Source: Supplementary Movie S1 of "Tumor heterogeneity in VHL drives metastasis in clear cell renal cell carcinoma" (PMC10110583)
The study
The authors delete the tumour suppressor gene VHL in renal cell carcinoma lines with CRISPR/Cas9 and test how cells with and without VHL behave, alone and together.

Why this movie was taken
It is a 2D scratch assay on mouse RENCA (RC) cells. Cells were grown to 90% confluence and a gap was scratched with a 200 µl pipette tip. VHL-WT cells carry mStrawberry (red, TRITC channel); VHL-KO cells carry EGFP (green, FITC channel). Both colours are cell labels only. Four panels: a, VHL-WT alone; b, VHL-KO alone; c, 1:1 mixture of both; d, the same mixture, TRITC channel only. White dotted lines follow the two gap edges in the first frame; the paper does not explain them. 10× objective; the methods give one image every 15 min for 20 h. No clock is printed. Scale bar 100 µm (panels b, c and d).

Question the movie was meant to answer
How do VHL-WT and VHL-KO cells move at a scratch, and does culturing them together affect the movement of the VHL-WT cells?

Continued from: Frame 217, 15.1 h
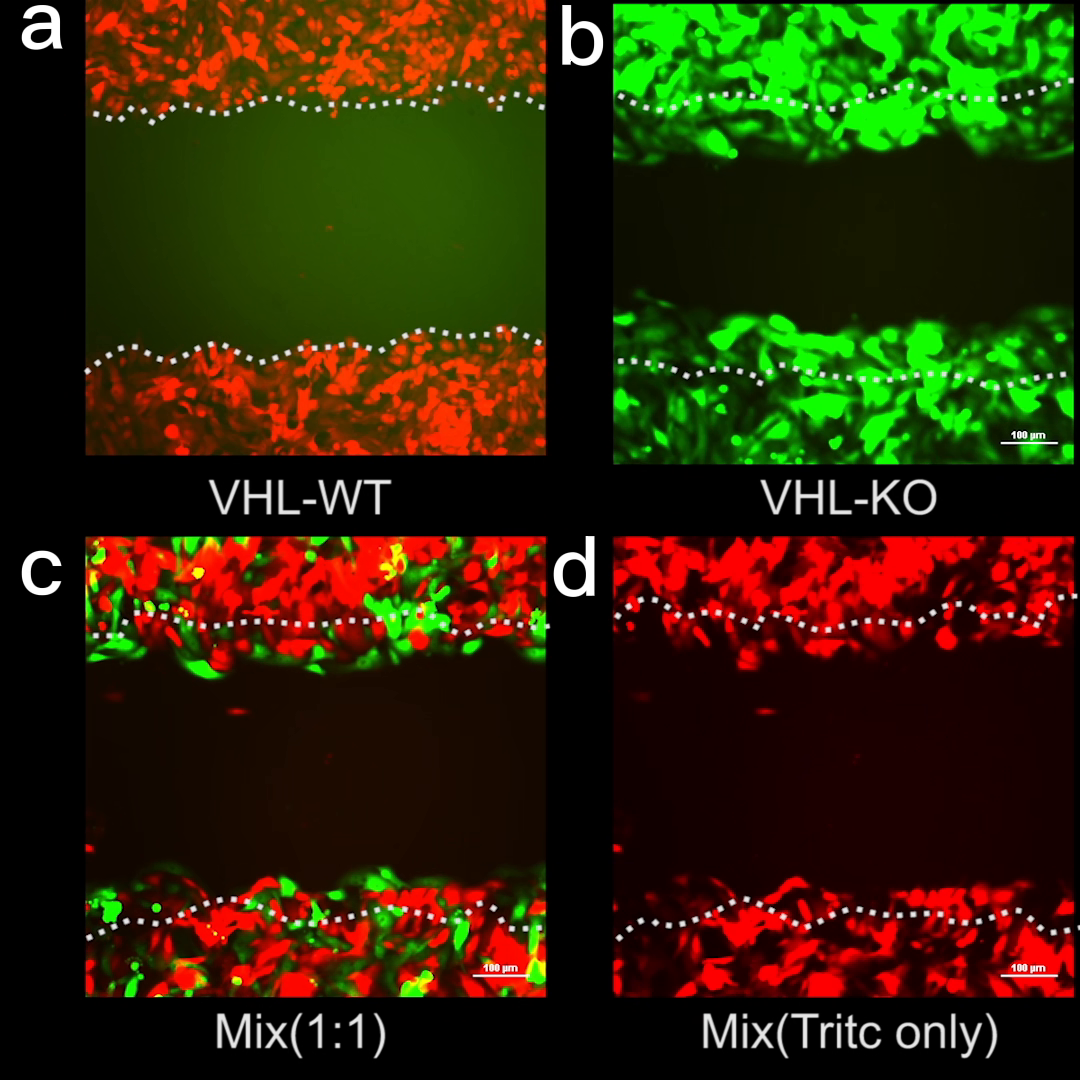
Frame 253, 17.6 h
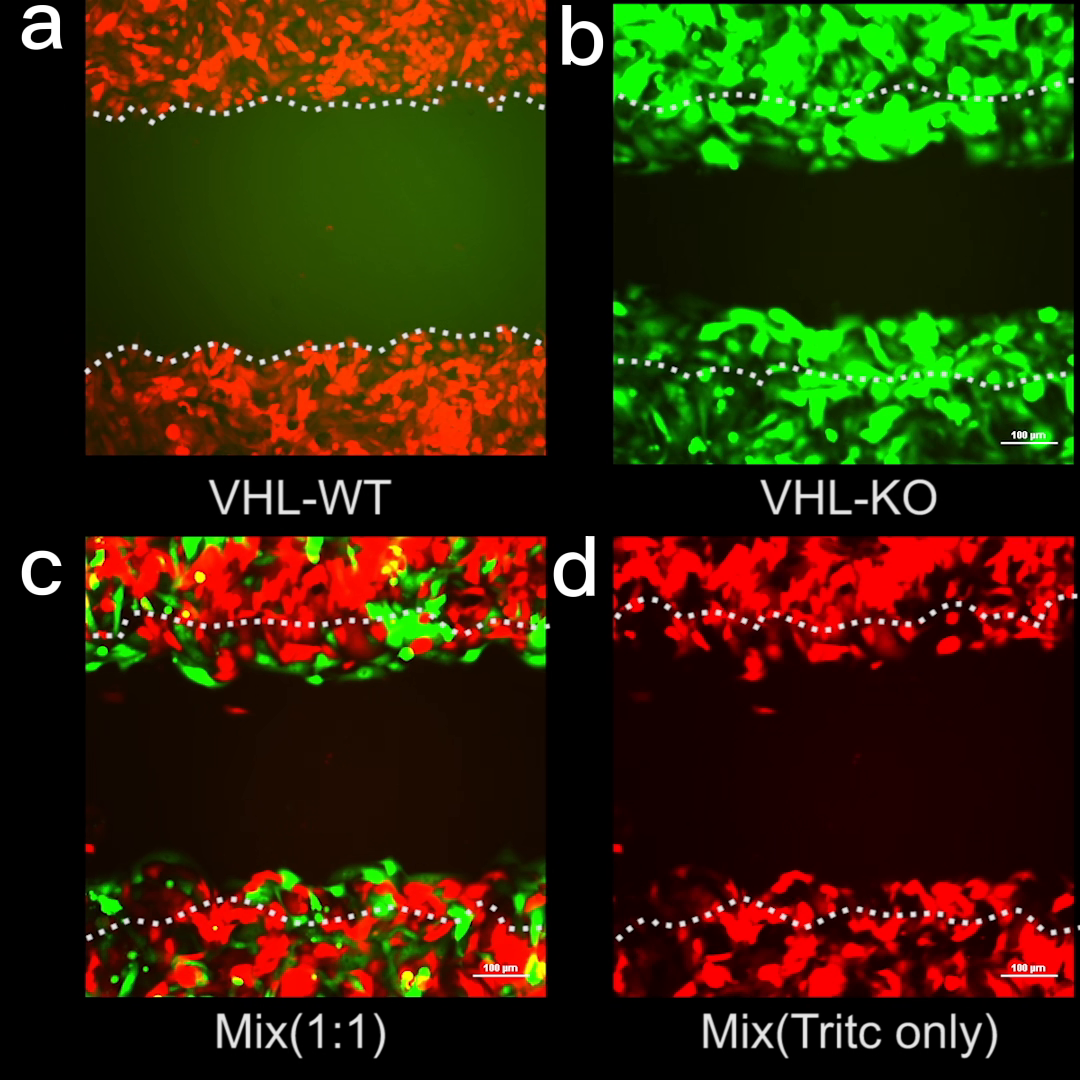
VHL-KO cells alone keep closing the gap as one connected front, at an unchanged pace: each side gains roughly 15-20 µm, about 6-8 µm/h, leaving the gap about 45% narrower than at the start. The wedge-shaped upper edge cell has drawn in to a narrower profile, so edge cells probably alternate protrusion with retraction while the sheet moves on. A compact cell also reaches the lower margin, showing that followers still arrive. VHL-WT cells alone hardly change place or shape behind their line; the small body at their upper edge still pokes out and retreats.

In the mixture, one VHL-WT cell beside the leading VHL-KO cell has moved to about 100 µm past the upper line, nearly level with its neighbour at about 110 µm. Lower VHL-WT edge cells reach about 75 µm and become longer and curved, suggesting renewed adhesion and crawling. This makes the co-culture effect clearer, and such close pairing would suit contact or local signals, though neither is tested. The rounded VHL-WT cell is now a smaller oval; no pair of daughters is visible.

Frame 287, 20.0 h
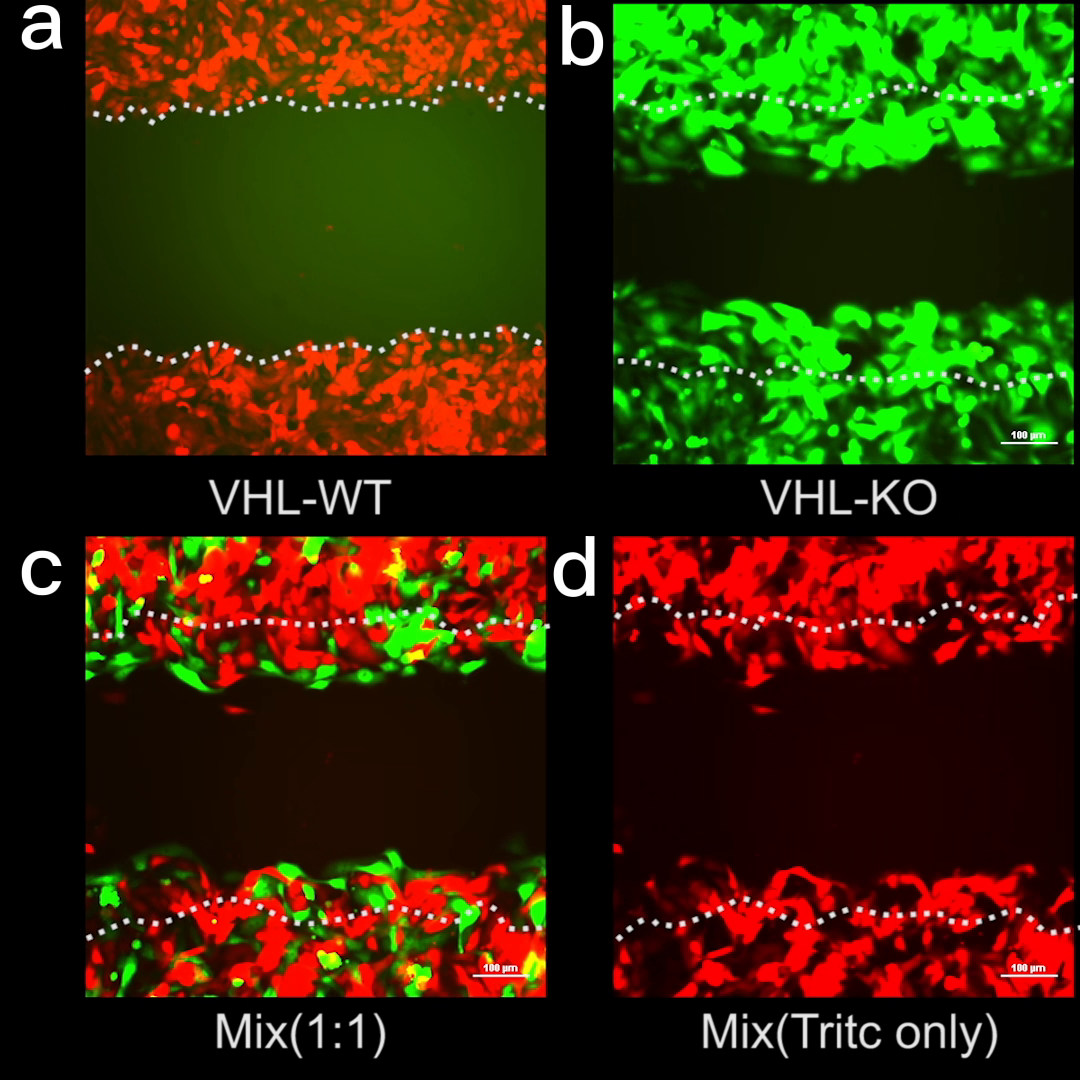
VHL-KO cells alone keep migrating as one sheet. Each front gains roughly another 15-20 µm (6-8 µm/h), and the gap is now just over half closed. Behind the lower front a dark space opens suddenly at about 19.5 h, when a broad VHL-KO cell contracts between one recorded image and the next into a lobed body against its neighbour. It probably lost its grip and recoiled, or is dying; the front beyond it stays continuous. VHL-WT cells alone end where they started, with their sheet almost unchanged.

In the mixture, the VHL-WT cell beside the leading VHL-KO cell fans out and stays nearly level with it, about 110 µm past the upper line. Lower VHL-WT cells stretch into thin arcs around 75-85 µm out. The small oval VHL-WT cell becomes angular and extends a tail, suggesting it re-spread rather than died; a rounded VHL-KO neighbour now overlaps it, so contact or engulfment cannot be told apart here. Co-culture is thus associated with VHL-WT advance, with VHL-KO cells slightly ahead. Whether the cause is secreted cues, contact, matrix or growth remains untested here.

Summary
RENCA cells at a free edge can polarise, protrude and crawl while pulling on attached neighbours. pVHL normally restrains HIF-α, and in earlier RENCA work its loss lowered E-cadherin, gave an elongated mesenchymal shape and sped scratch closure while slowing growth (PMC4928183); HIF is not measured here. For the first 2.5 h cells mostly reshaped. By 5.0 h VHL-KO cells alone were crawling past their starting line, and by 7.6 h whole cell bodies followed as a connected front. Each front then kept a steady 7-8 µm/h, reaching about 120-130 µm by 20.0 h, and the gap had narrowed by just over half. VHL-WT cells alone stayed almost frozen: cells hardly changed place, and only one small body at the edge poked out and withdrew. In the mixture, advance was patchy until about 10 h. VHL-KO cells then held most upper leading points and VHL-WT cells followed among them. By 20.0 h several VHL-WT cells were about 75-85 µm out, and one reached about 110 µm, nearly level with its VHL-KO neighbour. That mixed gap had closed by roughly 35%.

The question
The movie answers partly. VHL-KO cells advance steadily while VHL-WT cells alone do not, as 0.0, 10.1 and 20.0 h show. VHL-WT cells move further in the mixture than alone, seen best in the TRITC-only panel at 15.1 and 20.0 h, so co-culture is associated with their advance. The control is the weak point. Its near-total stillness is unusual, since VHL-WT RENCA cells elsewhere closed 26% of a scratch in a day (PMC4928183), and the VHL-WT panel of Movie S3 is the same field shown again, not a second well. The VHL-KO and mixed panels also hold about 120 distinct images against about 80 for VHL-WT alone. At 15 min each they would span 30 h and the speeds would fall to about 5 µm/h, but mixed VHL-WT cells are already past their line at the matching image number. In Movie S3, VHL-WT cells in VHL-KO conditioned medium advance modestly, at most about 50 µm, so secreted cues may contribute. Yet two isolated VHL-WT cells in the mixed gap spread and elongate without travelling, which suggests that soluble cues may not be enough for lone cells. Contact, pulling and matrix cannot be separated. Replicate VHL-WT wells and a VHL-WT/VHL-WT two-colour mixture would be needed.

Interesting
First, VHL-WT cells alone become nearly three times brighter without rearranging. The empty gap also brightens, and cells and gap dim together at about 19 h, so illumination, exposure or display contributes along with possible reporter accumulation; crowding is not shown. The stillness itself could mean tight adhesion or a stressed well. Confidence in the stillness is high, in its cause low; nuclear counts and a viability dye would test it.

Second, VHL-KO cells increasingly form a rim along the upper mixed front, many stretched parallel to the edge. They are outermost along about 40% of that front at 0.0 h and about 85% at 20.0 h; the lower front shows a weaker trend, to about 60%. They could act as leaders, or simply sort outward by moving faster. Confidence in the pattern is fairly high, in leadership low; tracking and laser ablation of rim cells would separate these.

Third, large VHL-KO cells twice contract within minutes into lobed bodies, in the mixture at about 4 h and in VHL-KO alone at about 19.5 h. Loss of adhesion under tension or death could explain this; since it also occurs without VHL-WT cells, competition between genotypes is not required. Overlap of the two labels stays near 5% of the labelled area, so rising engulfment is not shown. Confidence in the contractions is high, in their cause low; a caspase reporter with adhesion imaging would test it.

